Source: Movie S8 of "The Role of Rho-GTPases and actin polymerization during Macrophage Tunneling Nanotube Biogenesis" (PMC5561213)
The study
The authors use live and super-resolution imaging, inhibitors, gene knockdown and biosensors to study tunneling nanotubes (TNTs) in cultured mouse macrophages. They define TNTs as thin, actin-containing membrane tubes, at least 8 µm long, that connect two cells and lie above the substrate.

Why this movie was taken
It is part of the basic description of TNTs, before the inhibitor experiments; its caption mentions no inhibitor. The cells are RAW/LR5 macrophages (a RAW 264.7 subline) stably expressing GFP-CAAX, which labels the plasma membrane. Single panel, GFP channel only, shown in greyscale. The methods for this type of imaging give a 60X objective, a stage at 37 °C, buffer with 5% serum, and one image every 10 s for 10 min; the printed clock runs from 00:00 to 10:00 (min:s) over 61 frames. Scale bar 5 µm. Contrast may have been locally enhanced to show faint structures, as in the matching figure.

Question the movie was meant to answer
Do thin membrane structures between neighbouring macrophages appear, change or disappear over ten minutes, and if so, how?

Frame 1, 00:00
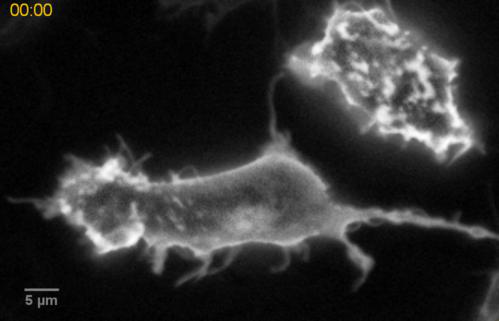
Macrophages constantly remodel their surface: actin polymerization, steered by Rho-family GTPases, pushes out ruffles and filopodia, while adhesion and contraction shape the body and tail. Some also share tunneling nanotubes, thin actin-containing membrane bridges that in other work carry signals or cargo between cells. Such a bridge could arise when a protrusion reaches a neighbour, or when two touching cells part and draw a tether between them. The movie asks whether these links form, change or break within ten minutes, with GFP-CAAX reporting plasma membrane but not actin or cargo.

At the start, two macrophages already appear linked. The elongated cell raises a small cone of membrane from its flank, and from it a thin process about 10 µm long reaches a pointed corner of its neighbour. That is long enough for a nanotube, but one plane cannot show whether it clears the substrate or has a continuous lumen. Its gentle curve suggests it is not under strong tension. The neighbour is heavily ruffled, its folded membrane concentrating GFP-CAAX. The elongated cell keeps its ruffles at one end, probably its front, and has a smoother body, short side protrusions and a long process at the other end. How the link formed predates the movie.

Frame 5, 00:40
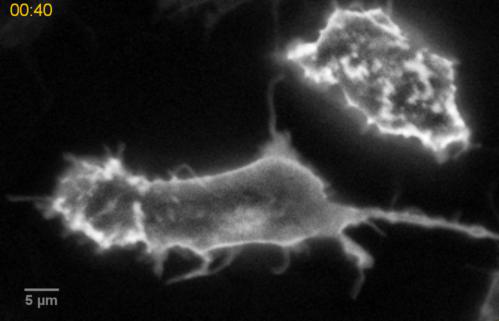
The neighbour is folding back the membrane at its pointed corner, right where the link arrived. The thin sheet there narrows over about 20 s into two dense GFP-CAAX-rich ridges, as expected if a ruffle collapses or folds upward, probably through actin turnover and contraction. This brings the attachment into doubt: the process now fades out 2–3 µm short of the corner, although a fine or out-of-focus strand could still cross the gap. The shaft keeps its length and curve and does not recoil. If it has come free, it was carrying little tension and is probably stiffened by its own actin or held by the substrate, so it may have been a protrusion touching a mobile ruffle rather than a continuous tube.

The elongated cell loses long spikes above its ruffled end within 10 s, while fine filopodia appear along its tail process. Its body and link base stay put, so remodelling is confined to the edges.

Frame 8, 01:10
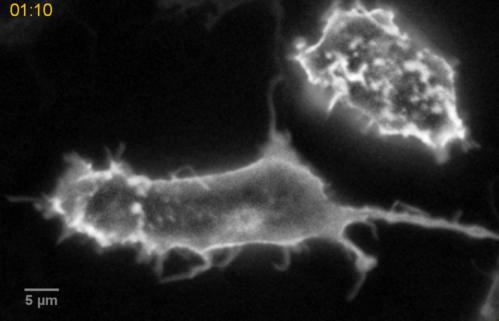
The neighbour is withdrawing its corner from the process while it builds new membrane along the flank facing the elongated cell. The corner's folds shrink back by 1–2 µm. Beside them a diffuse bulge swells, and at its edge a GFP-CAAX-dense fold sharpens into a spike about 3 µm long within 20 s. This is probably an actin-driven ruffle rising out of focus, although a bleb could also give the bulge.

The process does not follow the retreating corner, so a load-bearing attachment there is unlikely. A dim strand also continues past the corner in nearly the same line, so my earlier reading may be wrong: the process may pass this neighbour and lead to another cell.

The elongated cell's thin protrusions are flexible. One beside the tail bends over and settles against it within 20 s, and two on its lower side meet, closing a loop. Thus protrusions can make contact without forming a bridge between cells.

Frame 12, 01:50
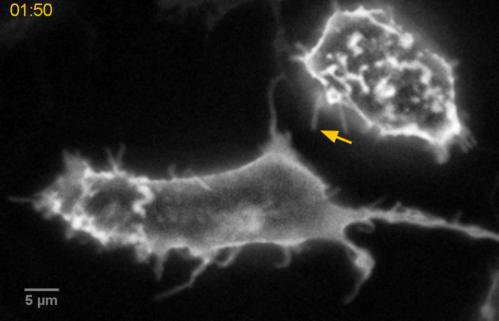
The neighbour is replacing its broad ruffle with thin, straight protrusions aimed across the gap at the elongated cell. Its GFP-CAAX-dense spike folds back into a compact knot by 01:40 and then a ring about 2 µm wide, perhaps a ruffle curling shut, as in macropinocytosis, although uptake is not shown. Two finger-like protrusions arise beside it. One lengthens from about 3 to 4 µm between 01:30 and 01:40, a plausible rate for actin-driven filopodial growth. The other, marked by the authors, is already a faint, blurred trace of nearly its full length at 01:40 and stands out sharply at 01:50, 4–5 µm long. It therefore mainly settled into the focal plane over those 10 s, and its birth out of focus was not seen. Neither clearly reaches the elongated cell, so these are candidate nanotube precursors rather than bridges.

The elongated cell's loop opens between 01:40 and 01:50 and the freed protrusion extends nearly straight, so that contact was reversible, with no lasting fusion. The older process keeps its shape, and its link to the dim strand remains unresolved.

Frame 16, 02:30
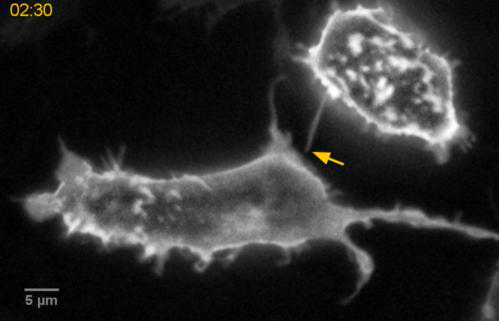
The neighbour keeps one finger and extends it toward the elongated cell while losing the other. The kept finger lengthens from about 4 to 7–8 µm in 40 s, its tip advancing in every frame by about 0.5–1.2 µm per 10 s. Steady, straight extension while both cell bodies stay put favours growth by protrusion, probably driven by actin polymerizing at the tip, over a tether pulled between separating cells. Its sibling dims and is gone by 02:20, and the ring beside them flattens into the margin. The tip ends about 1 µm from the elongated cell, so I see no clear contact and cannot yet call this a nanotube.

The elongated cell swells a smooth, rounded lobe from its ruffled end, either a thin lamella or a bleb. Its freed lower protrusion loses about 7 µm of visible length by 02:00 and then curls into a small ring; that is fast for actin-driven retraction, so it probably folded or left focus. The older process is unchanged.

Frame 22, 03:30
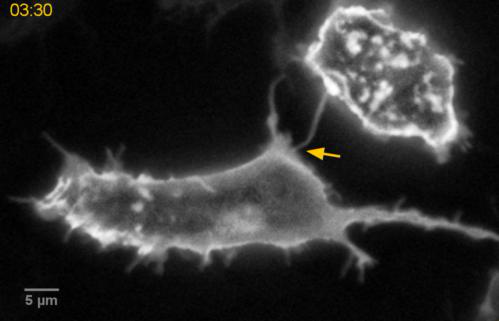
The neighbour's finger has now reached the elongated cell and stayed there, making this the first new link seen forming. Its tip closes the last gap by 02:40, and the connection then remains about 9 µm long. This is long enough for a nanotube and was built by outgrowth, since neither cell body moved apart. Adhesion at the tip is likely but unproven, and membrane fusion or a shared lumen cannot be judged from GFP-CAAX.

Between 03:00 and 03:10 the straight shaft kinks, and its last 2 µm or so swings toward the cone supporting the older process. The contact shifts about 1.5 µm, then holds through 03:30. A bent shaft is not a taut tether: continued growth may be buckling it against the cell, or the target's moving surface may be carrying the tip along.

The older process begins to change as well. From 03:00 a swelling grows about 3 µm above its base, and the GFP-CAAX signal along the process rises about 1.6-fold while the cell body does not brighten. The elongated cell is probably feeding membrane into it, although better focus could contribute.

The elongated cell collapses its smooth lobe into GFP-CAAX-dense folds and spikes, which suits a thin sheet turning into ruffles. Its lower branch loses its curved end by 02:50, then splays into short spikes.

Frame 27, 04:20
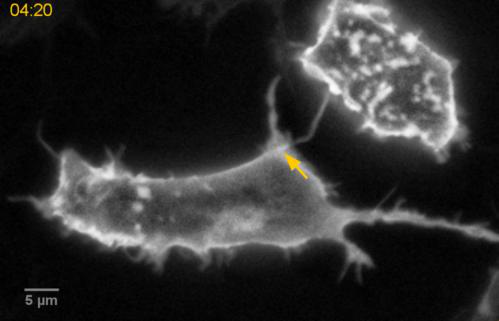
The neighbour's finger has not stopped at contact: it appears to keep growing across the elongated cell. The shaft reaches the base of the cone by 04:00, and by 04:20 a GFP-CAAX streak continues its line about 3 µm inside the cell's outline, bringing the visible path to roughly 12 µm. Both cell bodies stay put, so outgrowth, probably actin-driven, still explains the lengthening better than stretching. This revises my earlier idea of a tip adhering where it touched. It is probably sliding over the upper surface, although a path beneath the cell or a fold in the target's own membrane is possible. Overlap still does not show fusion. The persistent bend suggests side contact at the cell edge rather than a taut tether.

The older process keeps gaining membrane, now along its outer half, where the GFP-CAAX signal nearly doubles while the swelling near its base fades after 03:50. This suits membrane spreading outward, although refocusing could add to it. Its hooked end shortens by about 1 µm and stops about 1 µm short of a dim, pointed edge. A transmitted-light (DIC) recording of the same cells shows this edge belongs to a third, weakly labelled cell, which may be the process's partner instead of the neighbour. The elongated cell's ruffled end smooths into a thin, angular sheet, so it alternates between folding and spreading.

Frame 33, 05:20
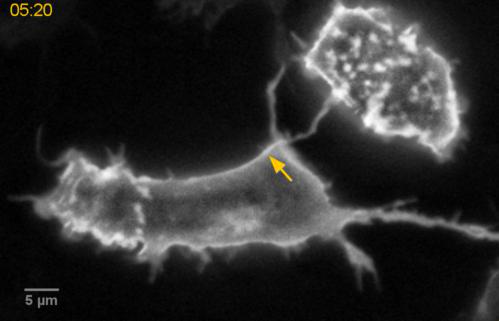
The neighbour keeps its bridge to the elongated cell while the far end probably goes on creeping across the base of the cone. The GFP-CAAX streak beyond the contact advances about 3 µm past its 04:20 position by 05:00, roughly 0.5–1 µm per 10 s, then makes no clear further advance. By 05:20 it lies across the root of the older process and merges with the elongated cell's margin on the other side, so the finger seems draped over or under that root. A fold of the target's own edge, exposed as the cone shrinks, could look similar. The true tip is no longer separable from the target's membrane, and fusion remains untestable.

The shaft gains a second bend and looks slightly thicker. A slack, bending shaft argues against tension, and continued growth against a fixed contact could buckle it. At its root, the neighbour gathers a membrane-dense knot, probably a ruffle.

The elongated cell's cone shrinks, leaving the older process and the new link converging on one corner. The older process gathers membrane into a knot at a new sharp bend and extends its tip about 2 µm, through growth or refocusing, so that by about 04:50 it meets the dim edge of the third cell. That is apparent contact, not proof of a connection. The elongated cell's ruffled end folds again.

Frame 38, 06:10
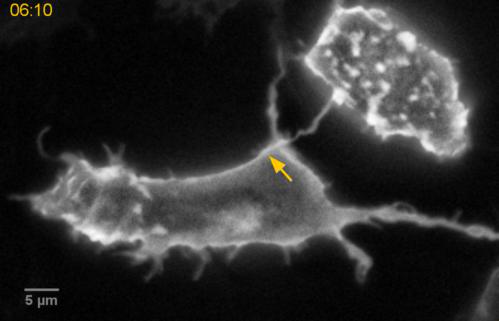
The neighbour holds its bridge steady while spending its protrusive activity elsewhere. The kinked shaft keeps its length, bends and contact at the elongated cell's corner throughout, now more than three minutes after first contact. That suggests a lasting anchorage, without showing fusion. At the root, the membrane-dense knot compacts to about 2 µm, perhaps a collapsed ruffle. From 05:40 the neighbour's far corner spreads 2–3 µm outward as a ruffled edge, probably actin-driven, yet the shaft does not straighten, so this spreading does not load it.

The older process extends its visible path by about 3 µm, mostly after 05:50, as a thin filament running along the third cell's dim, pointed edge. It has probably grown or come into focus over that cell, although the filament could belong to the third cell itself. Meanwhile a membrane knot forms partway along the shaft and creeps back toward the elongated cell, under 1 µm in 30 s. This could be the first sign of inward flow on actin, or membrane rearranging in the tube.

The elongated cell breaks up the fold behind its ruffled end and lengthens several small spikes along its lower margin.

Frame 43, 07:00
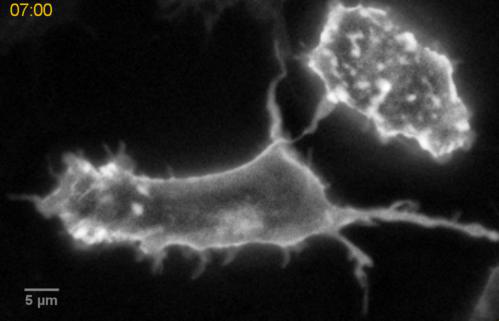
The neighbour is broadening the root of its bridge into a small membrane sheet. From 06:40 the shaft thickens just beyond the membrane-dense knot, and by 07:00 a wedge about 2 µm wide at its base occupies roughly the nearer half of the link. This is probably a lamella spreading along the shaft, driven by branched actin, or the knot unfolding. A pulled tether can also flare at its root, but the cells do not move apart and the outer half stays bent, so tension is less likely. That outer half looks thinner and dimmer, though still continuous to the elongated cell's corner.

The older process carries its membrane knot inward, from mid-shaft to its base, at about 0.4 µm per 10 s overall, while the inner half thickens to nearly 2 µm. This pace would fit actin-based retrograde movement, but the load itself is unknown. Its tip keeps running onto the third cell's edge.

The elongated cell's branch near the tail gains a thin extension of about 5 µm, mostly between 06:50 and 07:00, too fast for filopodial growth alone, so partly unfolding or refocusing. It also raises a new filopodium beside the bridge's contact. At its ruffled end, folds condense into GFP-CAAX-dense clumps and the long curled filopodium fades.

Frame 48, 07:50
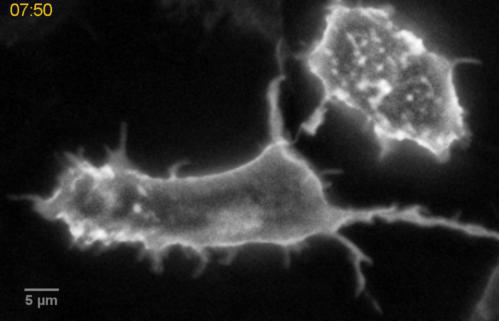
The neighbour is moving membrane outward along its bridge, so I revise my earlier reading of a sheet simply broadening the root. The dense knot flattens as the nearer shaft thickens evenly by 07:30. A flared swelling about 2 µm wide then forms near mid-bridge by 07:40 and sharpens 5–6 µm from the root by 07:50, leaving the root narrower. This is probably a ruffle or lamella travelling along the shaft, driven by actin. A bulge carrying cargo or a folding sheet is possible, since GFP-CAAX shows only membrane. Just a faint strand 2–3 µm long now joins the swelling to the elongated cell's corner, so the link may be thinning toward release, but I see no clear break.

The elongated cell is thickening its older process at the same time. The outer half, still about 1.3 µm wide at 07:00, reaches nearly 2 µm by 07:50, and its GFP-CAAX signal almost doubles. Both links are thus gaining membrane, each from its own root cell, probably by ruffle-like spreading.

The neighbour also grows a filopodium from its far side, about 1 µm per 10 s to roughly 4 µm, and a small triangular protrusion facing the gap from 07:30. The elongated cell lengthens a spike at its ruffled end and swings another beside the cone sideways, while its body stays put.

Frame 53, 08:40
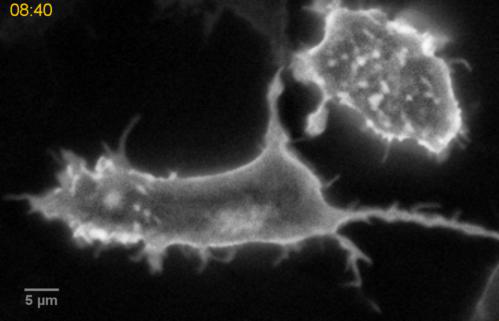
The neighbour is gathering the bridge's membrane into a bulb instead of passing it on to the elongated cell. The mid-bridge swelling stays 5–6 µm from the root but rounds from an angular flare at 08:00 into a smooth club 2–3 µm wide, behind a narrow neck. This weakens my idea of a ruffle travelling outward. A DIC recording of the same cells shows an irregular, partly hollow outline, which suits a curled membrane sheet better than cargo or trapped fluid.

The far part of the link changes too. The streak that lay across the root of the older process fades out between 08:00 and 08:20, as the cone rises there. The finger has probably drawn back about 3 µm toward the corner, unless spreading membrane masks it. The strand from the bulb drops almost to background at 08:20 and returns, flatter, by 08:40. I cannot call a break, or exclude a brief one; it could even be the elongated cell's own filopodium.

The elongated cell draws its corner 2–3 µm up into a cone under the older process from 08:10, while the process loses its hook and straightens. That shape suits a pull along it, or membrane flowing in.

The neighbour also pushes a smooth lobe, a bleb or lamella, about 2 µm toward that process after 08:20, and its triangular protrusion folds away by 08:20.

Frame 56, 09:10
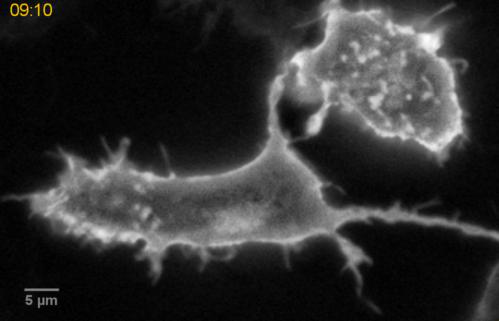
The neighbour keeps its bridge to the elongated cell, so I withdraw my suggestion that it was nearing release. The strand beyond the bulb, barely visible at 08:40, is by 09:00–09:10 a distinct, continuous thread about 3 µm long running into the elongated cell's corner, and the whole link still spans about 9 µm. Meanwhile the bulb slims from a club into a spindle about 2 µm wide. Membrane or cytoplasm is probably spreading out of it along the link, though mild tension or rotation could give the same shape; transfer between the cells is not shown.

The neighbour also swells its lobe 2–3 µm into the gap, and by 09:00 GFP-CAAX-dense ridges form within it, favouring a ruffling lamella over a simple bleb. At the same time the older process appears to curve onto the lobe's edge. This may be a second contact, although overlap at different heights remains possible.

The elongated cell shortens its long filopodium within 10 s, faster than typical retraction, so partly folding or defocusing, and raises another nearby.

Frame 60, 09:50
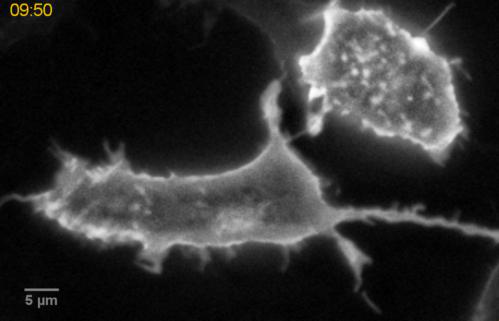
The neighbour keeps its bridge while folding away the lobe beside it. The thin outer thread stays about 3 µm long and straightens into the elongated cell's corner, while the bulb rounds up again by 09:30. So the bulb is not simply emptying outward as I suggested, and it may just be changing shape or rotating. The lobe collapses into GFP-CAAX-dense folds by 09:40. A strand then joins them to the bulb, enclosing a gap about 2 µm across; probably the bridge now has two roots, left by a folding ruffle, though overlap at different heights could look the same.

The older process separates from the lobe by 09:20, so that contact was brief or only overlap. Its shaft, about 1.5–2 µm wide at 09:20–09:30, widens to 2.5–3 µm by 09:50, perhaps a small sheet or trapped membrane. A faint strand still runs from its tip toward the edge of the third, weakly labelled cell, so that contact remains its likeliest far end.

The elongated cell's side filopodium straightens, bends and largely disappears by 09:50, showing how short-lived unanchored protrusions can be compared with the bridge.

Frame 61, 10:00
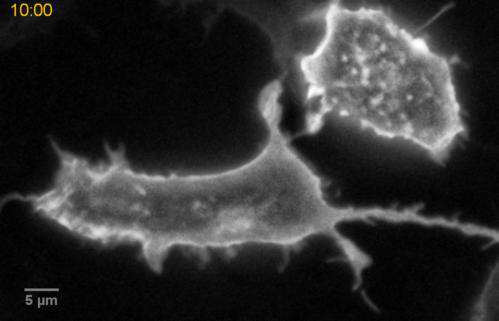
The neighbour still holds its bridge to the elongated cell as the movie ends, more than seven minutes after contact. The outer thread remains about 3 µm long and only sags slightly, and the bulb and gap at the root persist, though the gap's outer edge is fainter, so the second root remains uncertain.

The older process widens slightly further, to about 3 µm, and a GFP-CAAX-dense ridge now runs along it. This suits a small folding sheet better than the trapped membrane I suggested, although a swollen tube is possible. The faint strand from its tip persists.

The elongated cell fills in or folds a triangular lower protrusion that looked hollow at 09:50 and sharpens a spike at its ruffled end, while its body stays put.

Over ten minutes, one link formed by outgrowth, probably actin-driven, and outlasted many protrusions. Its length fits a nanotube, but actin content, height above the substrate, a shared lumen and transport remain untested here.

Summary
Macrophages constantly extend and retract membrane, probably through Rho-GTPase-steered actin turnover, though GFP-CAAX reports only membrane. The same cells appear with transmitted light (DIC) in the authors' DMSO vehicle control, so this is behaviour without inhibitor, but in vehicle. The elongated cell alternated between ruffling and spreading at one end, and many free protrusions changed or vanished within a minute or two, while both cell bodies stayed nearly in place. At 00:00 a process about 10 µm long seemed to join the cells. The neighbour folded back that corner by 00:40, and the process stayed; from about 04:50 its tip met the dim edge of a third, weakly labelled cell. From 01:50 the neighbour extended a finger across the gap at roughly 0.5–1.2 µm per 10 s, close to filopodial growth in another cell type [PMC6689027], reaching the elongated cell by 02:40. Because the cells did not move apart, outgrowth explains this link better than a drawn-out tether. Its shaft kinked from 03:10, which suggests slack. Its end seemed to creep across the root of the older process by about 05:00, and that streak faded between 08:00 and 08:20. After 07:00 the shaft became uneven, with a bulb near its middle and a thin outer thread still apparent at 10:00. Meanwhile the older process broadened from about 1.2 to 3 µm.

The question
Partly answered. A thin link does appear: the neighbour's finger crosses the gap from 01:50 to 02:40, shown near completion at 02:30. It then changes, with a kinked shaft at 05:20, a bulb and faint thread at 08:40, and a clearer thread at 10:00. Disappearance is less clear. The neighbour lost its apparent attachment to the older process by 00:40, but that may have been overlap. In the new link I saw no definite break, although the thread almost vanished at 08:20. At about 9 µm it meets the length criterion for a nanotube. Its actin, height above the substrate and membrane continuity were not shown, and one event cannot establish how common this route is.

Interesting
First, the bridge formed a bulb 2–3 µm wide that rounded and slimmed between 07:40 and 10:00. Its curled outline in DIC favours a folded ruffle over cargo or trapped cytoplasm. I am confident of the swelling, less so of its nature. Z-stacks with a cytosolic dye, actin and organelle markers would separate these, and photoactivating the dye in one cell would test transfer.

Second, the older process gained about sixfold in GFP-CAAX signal while the cell body did not brighten, and one membrane knot on it moved about 3 µm back toward the elongated cell between 05:40 and 07:00, near 0.4 µm per 10 s. This may be membrane delivery and retrograde flow along a maturing link; refocusing could explain part of the gain. I am confident of the thickening, moderately so of the movement. Fast Z-stacks with actin and membrane markers would test it.

Third, the new link lasted over seven minutes while many free filopodia vanished, so contact may stabilise protrusions. But a thin process at the elongated cell's ruffled end also persisted for all ten minutes with no visible partner, perhaps held by the substrate. My confidence in a contact effect is low. Lifetimes of touching and non-touching protrusions could be compared in 3D, with adhesion molecules blocked.

